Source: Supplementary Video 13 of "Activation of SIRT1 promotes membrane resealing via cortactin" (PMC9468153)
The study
The authors injure the plasma membrane of cultured cells and isolated mouse muscle fibres with a laser, and test what the deacetylase SIRT1, the SIRT1 activator resveratrol and the actin-binding protein cortactin do in the response.

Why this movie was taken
It belongs to a set (Videos 13-16) testing the SIRT1 inhibitor Ex527 (30 µM, 12 h) or Sirt1 siRNA (48 h) against controls. By file order it is probably the vehicle control for Ex527, but the caption does not say, so the treatment is unsure. One C2C12 mouse myoblast expresses actin-GFP (green), which reports actin; cells with well-formed cortical actin were chosen. Confocal, single panel, 100x objective. A 405 nm laser hits a 1 x 1 µm area at a cell edge, repeatedly over about 20 s. The methods give images every 5 s, before injury and for 4 min after; this file's exact timing is not stated. No clock or scale bar is visible in the two frames seen. The white box is not explained; it may mark the area around the injury.

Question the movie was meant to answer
Does the actin-GFP signal at the cell edge change after laser injury, and if so where and when?

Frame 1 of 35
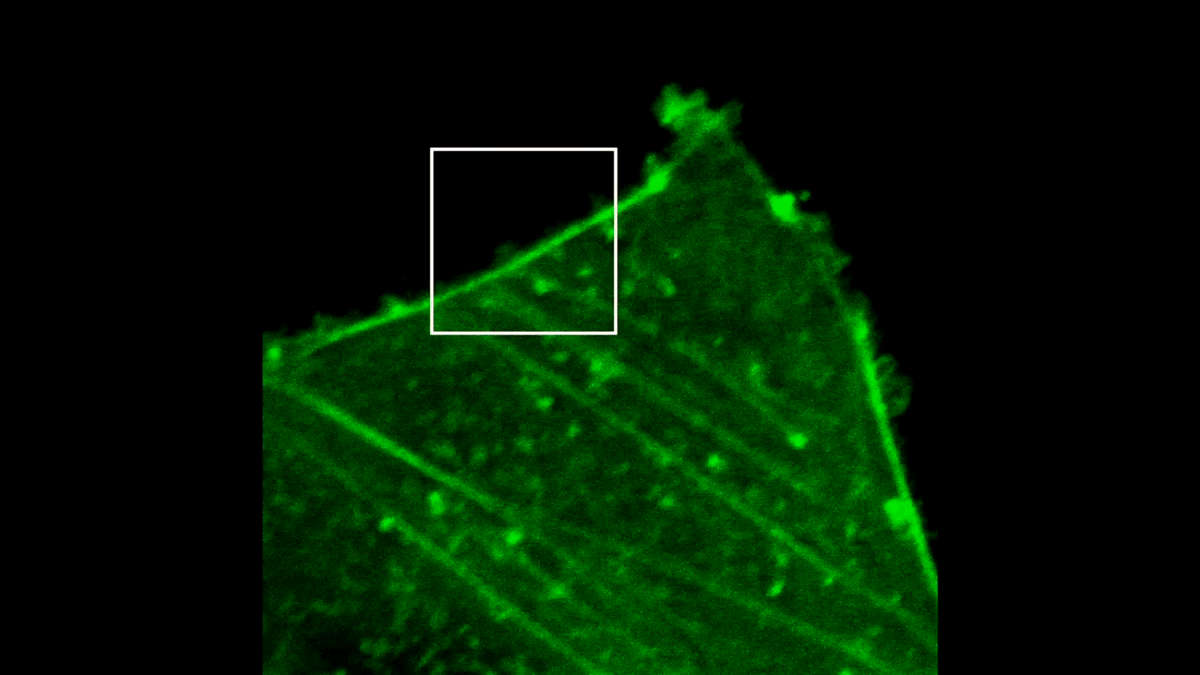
This C2C12 myoblast keeps its shape with a contractile actin skeleton beneath a plasma membrane that must stay sealed against the calcium-rich medium. Actin-GFP marks both filaments and free monomer, so bright structures are dense filament arrays, while the diffuse haze is probably largely unassembled actin that could feed new assembly. Here a nearly continuous actin cable lines each of the two free edges meeting at the cell's corner, and roughly parallel stress fibres cross the interior. These straight cables suggest a cortex under tension, probably anchored at adhesions, which the label does not show. The edge is also active: small ruffles fringe it, a thin loop of actin-lined membrane bulges from one side, and actin clusters at the corner. The scattered puncta could be endocytic patches, adhesion-related actin or small dorsal protrusions; actin alone cannot separate them.

The cable crossing the boxed edge is unbroken, with no gap or local build-up, so the cell looks uninjured. The laser will probably strike there. In other cells, calcium entering a wound drives local cortical disassembly, which lets vesicles reach the membrane, followed by actin rebuilding. The experiment asks whether the cortex here loses or gains actin, and whether SIRT1 activity, perhaps through cortactin, matters.

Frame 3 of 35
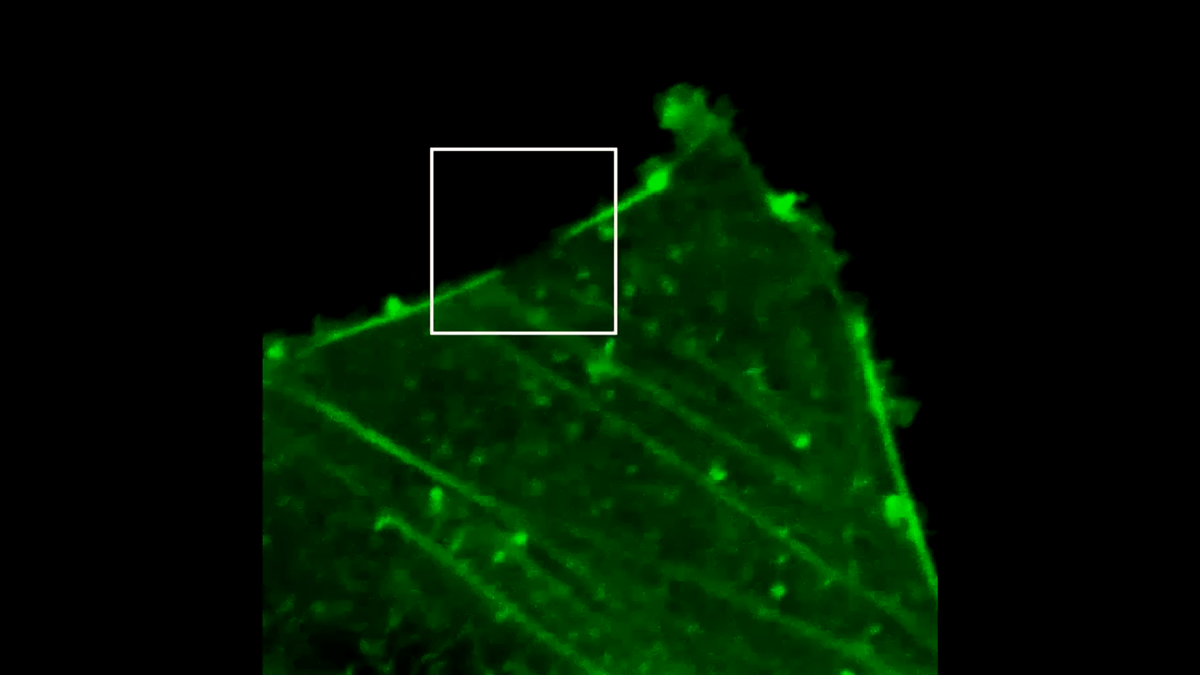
The myoblast has lost the labelled actin cable along a short stretch of its boxed edge, almost certainly where the laser struck. The cable was still continuous one frame earlier, so the loss falls within a single imaging interval, and nearby puncta have dimmed too. Calcium entering through a torn membrane could activate severing proteins and calpains that dismantle the cortex, and the laser could also cut filaments directly. However, 405 nm light can bleach GFP, so missing signal alone does not prove missing filaments.

The two cable stumps still lie on their original line, and faint cytoplasmic signal fills the space between them. The edge has neither recoiled widely nor ballooned outward, so the remaining cortex and its attachments probably still hold the cell's shape. No actin has gathered at the gap yet. Refilling from the gap's margins or fresh assembly there would show turnover, but only enrichment above the starting level would point clearly to a repair response.

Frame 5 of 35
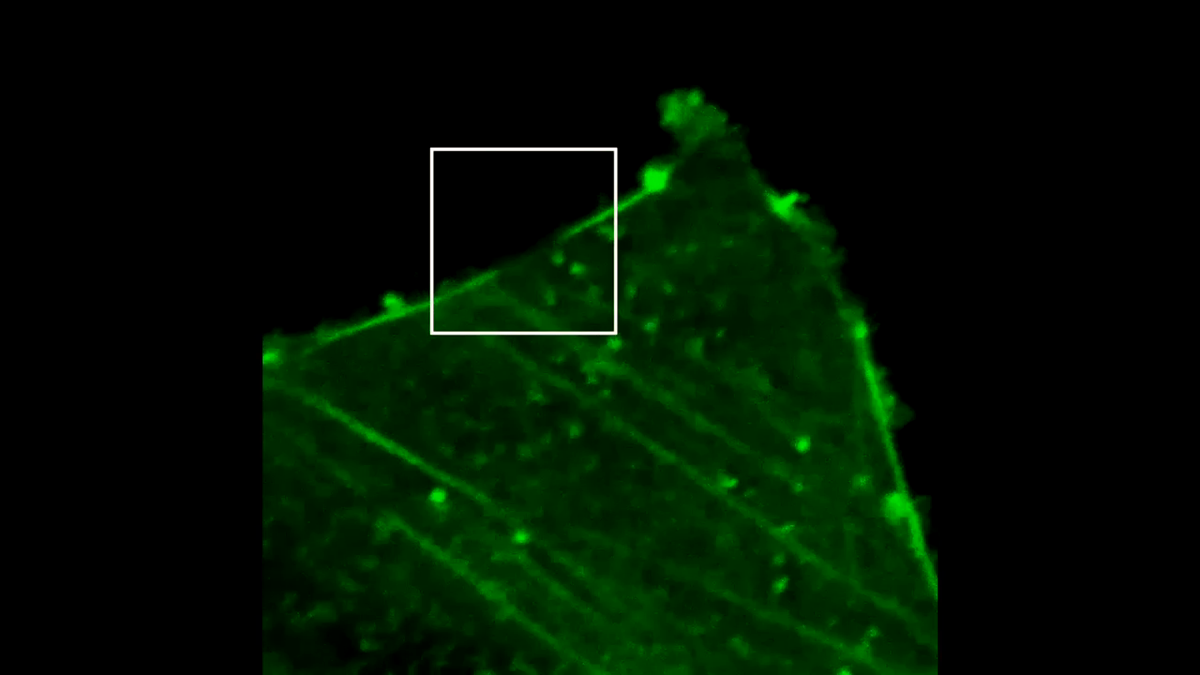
The myoblast has not rebuilt its cortical cable, but two actin puncta beside the gap have already recovered. The stumps end where they did before, with only a faint rim of actin-GFP spanning the gap at roughly a quarter of the cable's starting signal and no build-up above the neighbouring cortex. Free actin diffuses in within seconds, whereas a stable cable exchanges subunits more slowly, so the rim may be mostly monomer or a sparse new cortex.

The stumps' stillness matters: stress fibres that are truly severed in other cells retract over seconds to tens of seconds (PMC4559901). Either adhesions and membrane-cortex links pin the ends, or some filaments persist there, bleached and invisible.

The two puncta, just inside the gap near one stump, are not new: both were there before the laser, one of them touching the cable, and both dimmed with it. Within one frame they return to about their earlier brightness, while the cable stays dark and the rest of the cell dims. They probably renew their actin quickly, as endocytic or other branched-actin patches can, so unbleached subunits soon refill them. Wound-triggered assembly could add to this, but recovery to the starting level does not require it. Nothing yet shows a directed repair response.

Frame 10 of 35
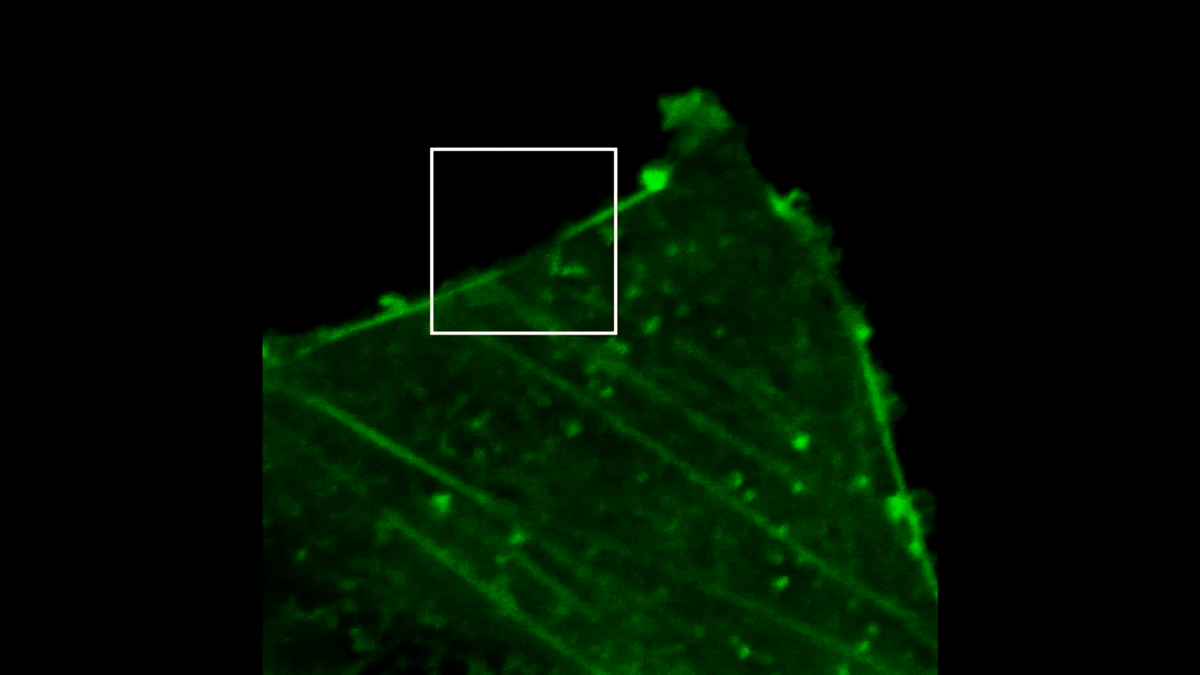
The myoblast is reorganising actin just inside the damaged edge, while the cable itself remains interrupted. The two puncta near one stump first elongate and join, then become an angled structure with one arm reaching toward that stump's end by the last two frames. This favours new filament assembly or bundling over simple dye refilling, since diffusing monomer would brighten the area evenly. Arp2/3-driven branching, which cortactin can stabilise, could build such a structure, as could actin coating a membrane compartment drawn toward the wound; the label shows neither.

The rim across the gap looks slightly fuller, particularly beside the other stump, but stays well below the neighbouring cable, so slow exchange of bleached subunits could account for it. Most puncta elsewhere remain compact, which makes a wound-linked response more plausible than before. However, ruffles and the small bulge farther along the same edge also change shape, so ordinary remodelling is not excluded.

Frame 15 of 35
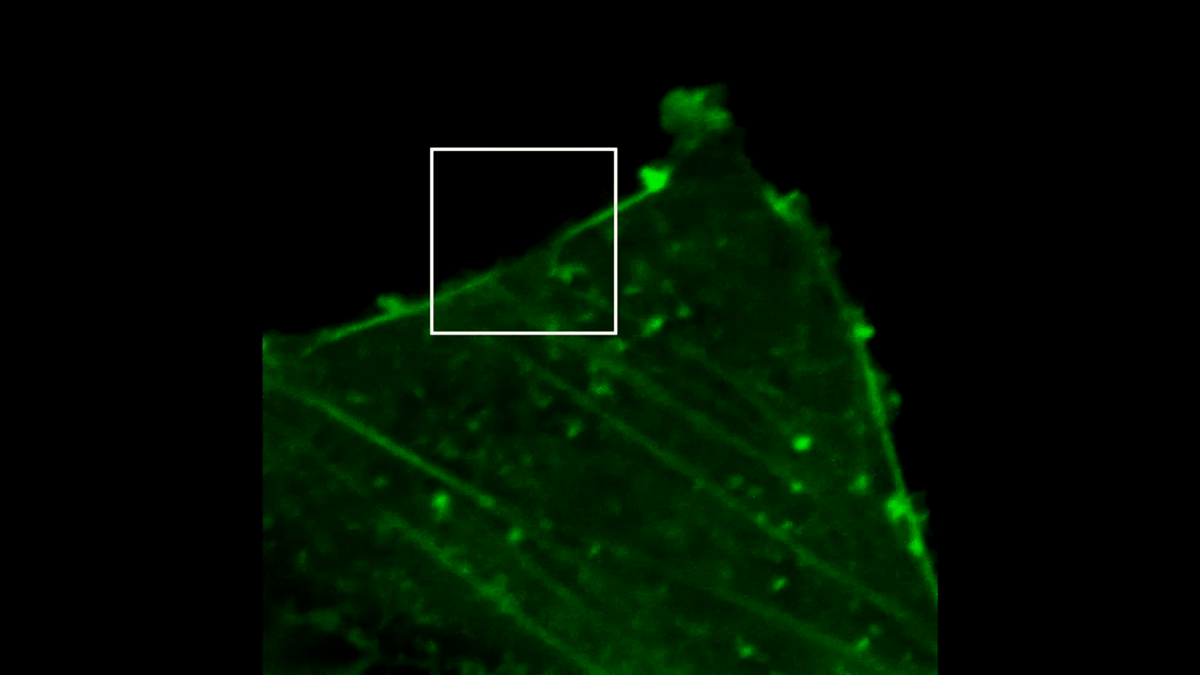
The myoblast is keeping its new actin structure beside the wound but has not closed the gap in the cable. The angled structure persists throughout, and its arm now runs almost continuously into the nearby stump, so the cable seems to curve inward there. Persistence at one site fits a filament bundle better than a passing endocytic patch, which typically lasts tens of seconds or less. Filaments may be growing from the stump, or the loosened cable end may be joining cortex just inside the edge.

The rim across the gap stays faint and the far stump's tip has, if anything, dimmed, so recovery is local and one-sided, with no enrichment at the edge itself. Interior stress fibres also fade, including the one ending nearest the wound. That could reflect calcium-driven loss of tension, but distant fibres fade too, so bleaching or slight focus drift is as likely. Puncta deeper in the cell keep brightening and fading, so ordinary turnover continues.

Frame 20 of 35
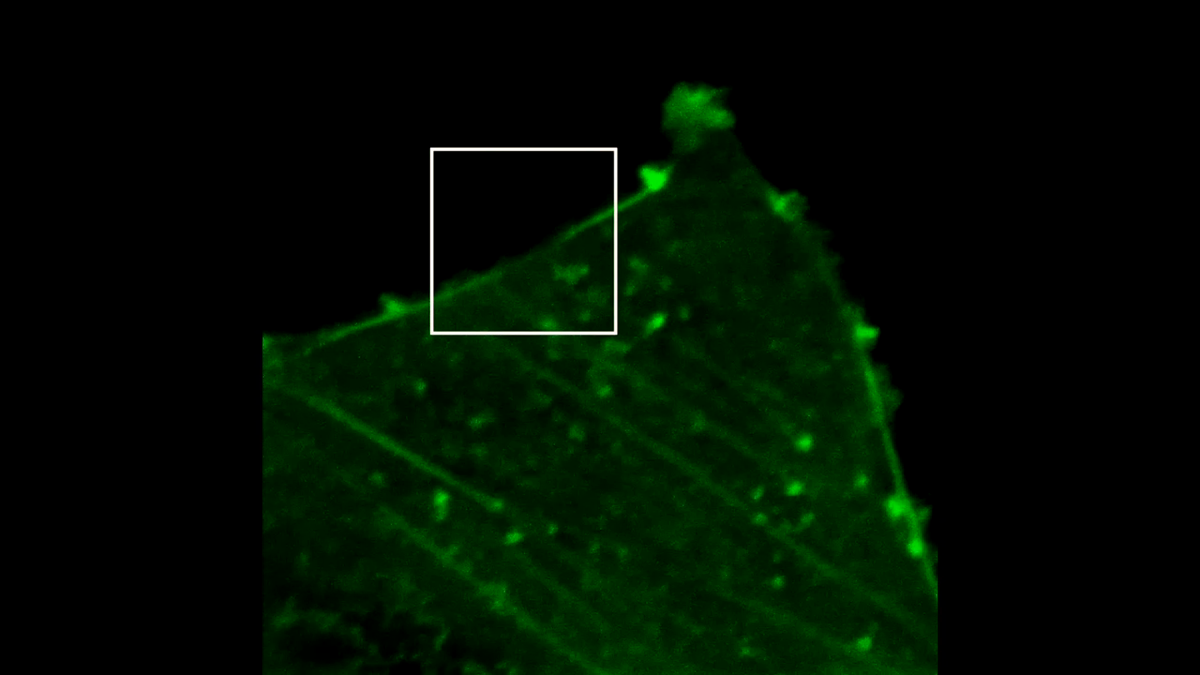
The myoblast has dismantled the inward arm that joined the stump to the nearby actin structure. The arm thins first and is gone by about the middle of this interval, leaving a separate patch just inside the edge. The last note's idea of a loosened cable end joining inner cortex now looks weaker: the arm was more likely a short-lived bundle or actin-lined membrane fold, lost by depolymerisation or by retraction.

Meanwhile the stump's cable follows the edge again, and a thin, straight rim leads from it toward the other stump. This could be sparse cortex re-forming along the membrane, but the rim remains dimmer than the flanking cable, so there is still no enrichment at the wound.

Far from the wound, actin puncta beside a stress fibre also rearrange into a loose arc over a few frames. Such turnover without injury nearby makes a wound-specific reading of the patch less secure.

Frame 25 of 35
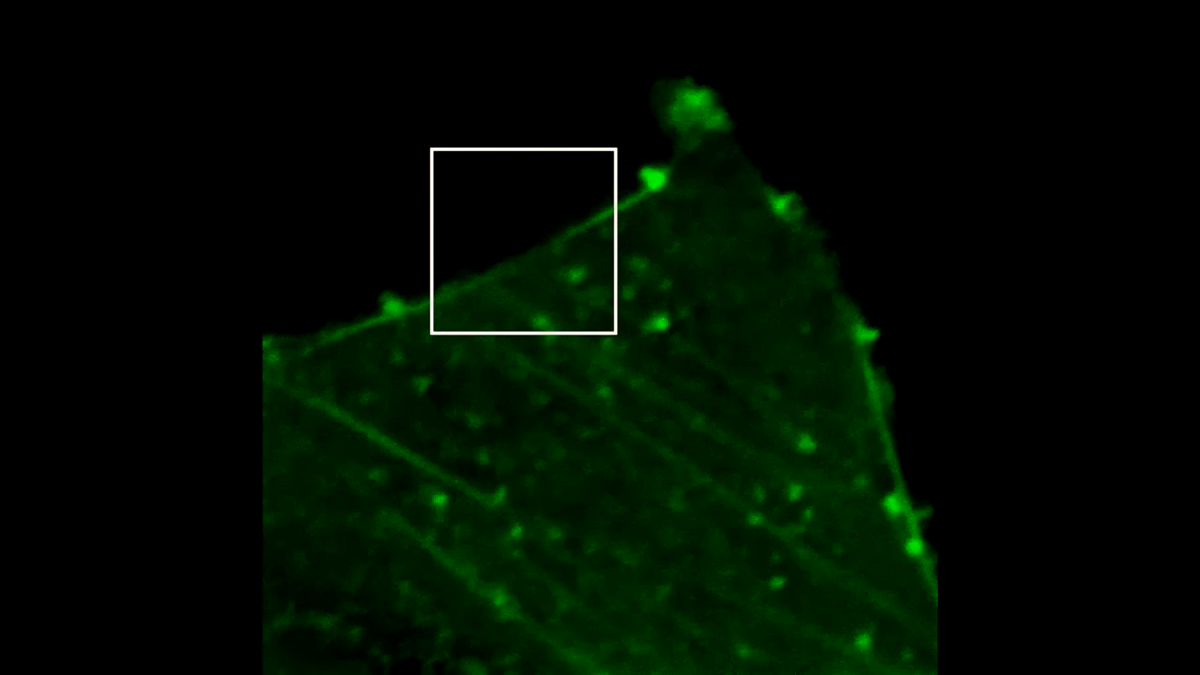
The myoblast has stopped visibly rebuilding its damaged cortex: the rim across the gap is no fuller than before and remains dimmer than the cable on either side. The cytoplasm just behind the gap now matches that behind the neighbouring cortex, so free actin has equilibrated; the lasting deficit suggests either that the stretch holds fewer filaments or that bleached subunits remain in slowly exchanging ones. The edge stays smooth and does not bleb at the wound, so the membrane still has mechanical support, although actin-GFP cannot show whether it has resealed.

The patch left just inside the edge condenses from an irregular shape into a compact punctum in the first few frames, and its centre brightens by about a fifth while the cell around it dims. Actin is therefore being concentrated there, by new assembly or by drawing in the outer filaments, rather than simply lost. Puncta elsewhere are compact too, so this alone does not tie it to the wound.

At the cell's corner, a thin, dim lobe starts to push out from the actin cluster in the last few frames, so protrusion begins well away from the injury.

Deep in the cell, one stress fibre gains a small hook at its inner end without shortening. Actin assembling beside its anchorage could explain this better than a loss of tension, which would more likely make the fibre recoil or buckle.

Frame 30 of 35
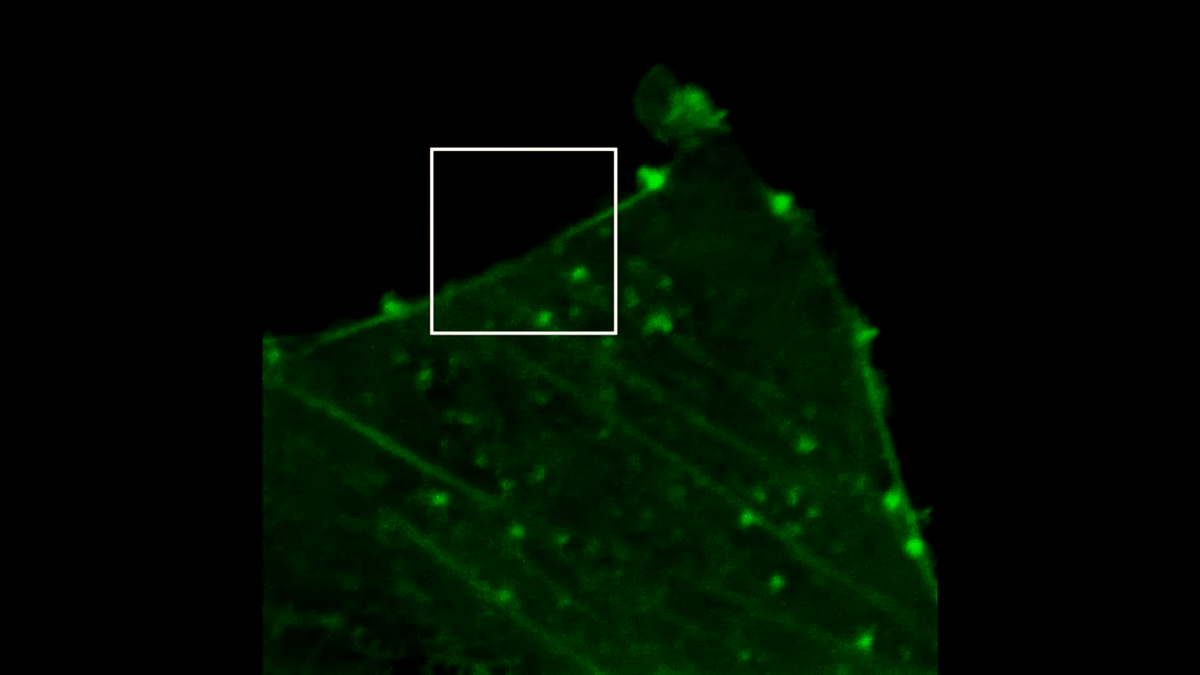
The myoblast expands the rounded lobe at its corner while the wounded cortex stays as it was, with a rim still dimmer than the flanking cable. The lobe swells steadily from the corner's actin cluster over all five frames, with a dim interior and only a faint margin. That fits a slow bleb, where membrane lifts off its cortex and fills with cytosol and free actin, or a thin ruffle folding out. Calcium-driven contraction after injury could raise the pressure for a bleb, but this edge was ruffling before the laser, and the wound itself does not bulge.

Near the wound, the patch left by the angled structure stays compact but brightens by about a third, although the cell as a whole keeps dimming, so it is gaining actin. A second punctum close by and a patch at the end of a distant stress fibre brighten by a similar fraction in the same frames. The gain therefore looks like a shift toward actin foci across the cell rather than a response confined to the wound. A larger punctum deeper in spreads into a crescent, perhaps actin partly wrapping a membrane compartment.

The stress fibre's hook breaks into separate puncta as the fibre keeps its length, so it was probably transient actin beside the fibre rather than lasting growth at its anchorage.

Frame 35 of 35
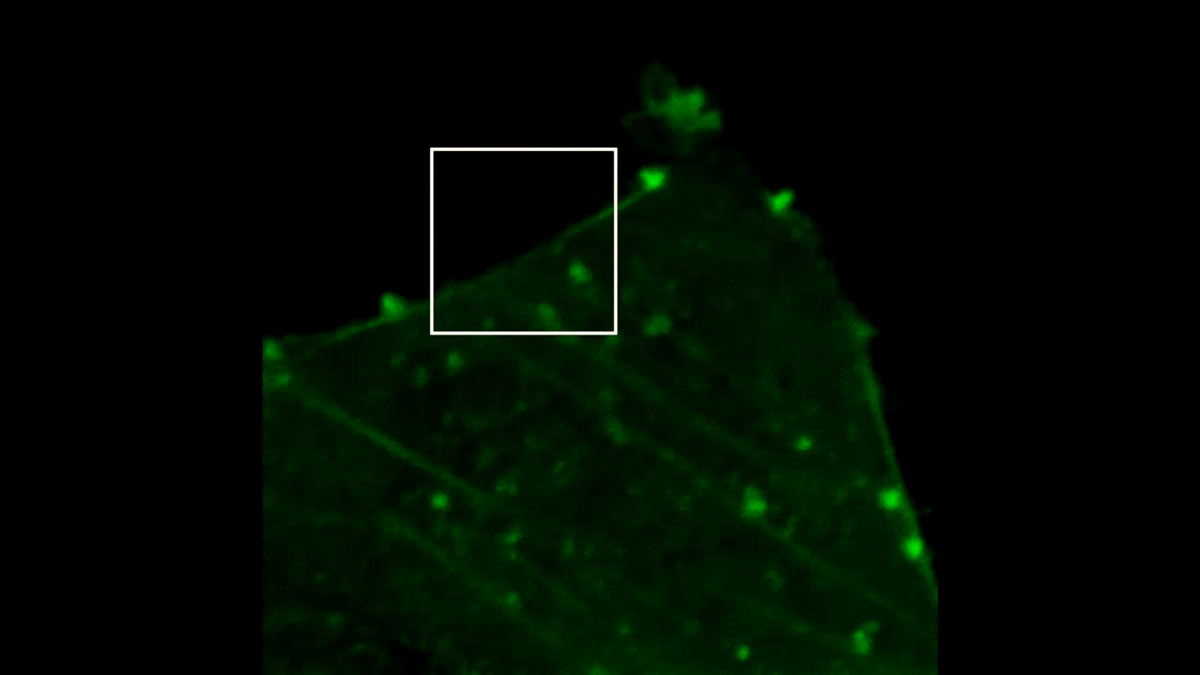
The myoblast ends the movie with its wounded cortex still thin: a fine rim spans the gap, but actin never rises above its pre-injury level there. The rim now contrasts less with its flanks mainly because the neighbouring cable has dimmed too, so this is not clear recovery. The smooth edge shows that support persists, not that the membrane has resealed.

The corner lobe keeps spreading for most of the interval, then shrinks abruptly in the last frame as it gives way to two smaller, thin-rimmed lobes and the actin cluster becomes more branched. This irregular refolding favours a ruffle over the slow bleb suggested earlier, since a bleb usually retracts as one rounded unit.

Deep in the cell, the ring of puncta beside a stress fibre disappears late while the patch at the fibre's end enlarges. The puncta may have merged into it, or disassembled as actin assembled there. The crescent near the wound also breaks up and becomes compact, but the last frame looks softer, so slight defocus may contribute.

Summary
This myoblast holds its shape with tensed actin cables under the membrane and stress fibres across its interior, while puncta and edge ruffles constantly turn over. The file gives no clock, so events are placed by frame. Between frames 2 and 3, a short stretch of edge cable lost its actin-GFP, almost certainly at the laser site. No further darkening follows, so this one interval probably contains the whole irradiation (about 20 s by the methods). Calcium-driven disassembly, direct cutting and bleaching could each explain the loss. Landmarks on both flanks did not move, so adhesions or surviving filaments probably held the stumps. A faint rim spanned the gap by frame 5. Just inside, two puncta that predated the injury dimmed with the cable, regained their brightness in frame 4 and joined into an angled structure by frame 10. Its arm met a stump by frame 15 and was lost before frame 20. The rest condensed by frame 25 and brightened to frame 30. The rim stayed thin to frame 35, while cables and stress fibres dimmed and a thin lobe spread from the cell's corner from about frame 24, refolding in frame 35.

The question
The movie answers this partly. Actin-GFP did change at the injured edge: a continuous cable in frames 1 and 2 became a gap in frame 3, at about a fifth of its earlier signal. The dim rim rose from about a quarter of the flanking cable's signal in frame 3 to half by frame 10, then showed no clear further gain. The later rise to about 0.7 in frame 35 came mainly from dimming flanks. Actin at the edge never exceeded its starting level. The gains lay just inside: the angled structure in frames 10-15, then its remnant, which brightened to frame 30 as the cell dimmed. Foci far from the wound brightened too, so this is not clearly a repair response. The movie cannot separate filament loss from bleaching, show whether the membrane resealed, or test SIRT1 without the matched treatments.

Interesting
First, the interrupted cable did not spring apart: landmarks on either side stayed put from frame 2 to 3 and afterwards. Adhesions or membrane-cortex links may pin it, or bleached filaments may still bridge it. The stillness is clear; the cause is not. A far-red filament probe such as SiR-actin with an adhesion marker, plus a low-dose bleach that does not wound, would separate these.

Second, puncta beside the wound recovered within one frame (3 to 4) while the cable did not, and then became an angled structure and finally a brightening punctum. Fast-renewing branched actin would explain the quick recovery, and a wound-recruited membrane compartment could organise what followed. I am moderately unsure, because similar puncta rearrange and brighten far away. Imaging cortactin and a membrane dye, with an Arp2/3 inhibitor and many cells, would test it.

Third, cables and stress fibres faded steadily while several compact foci brightened (frames 25-30). Actin may shift from bundles to faster-renewing foci. However, a calcium-driven actin reset in other cells largely spares stress fibres and reverses within about two minutes (PMC5140269), whereas this fading never reversed, and edge cables also fade in related movies. Bleaching that slow bundles cannot replace is therefore at least as likely, with some defocus at the end. Uninjured cells imaged identically, in z-stacks, would tell.

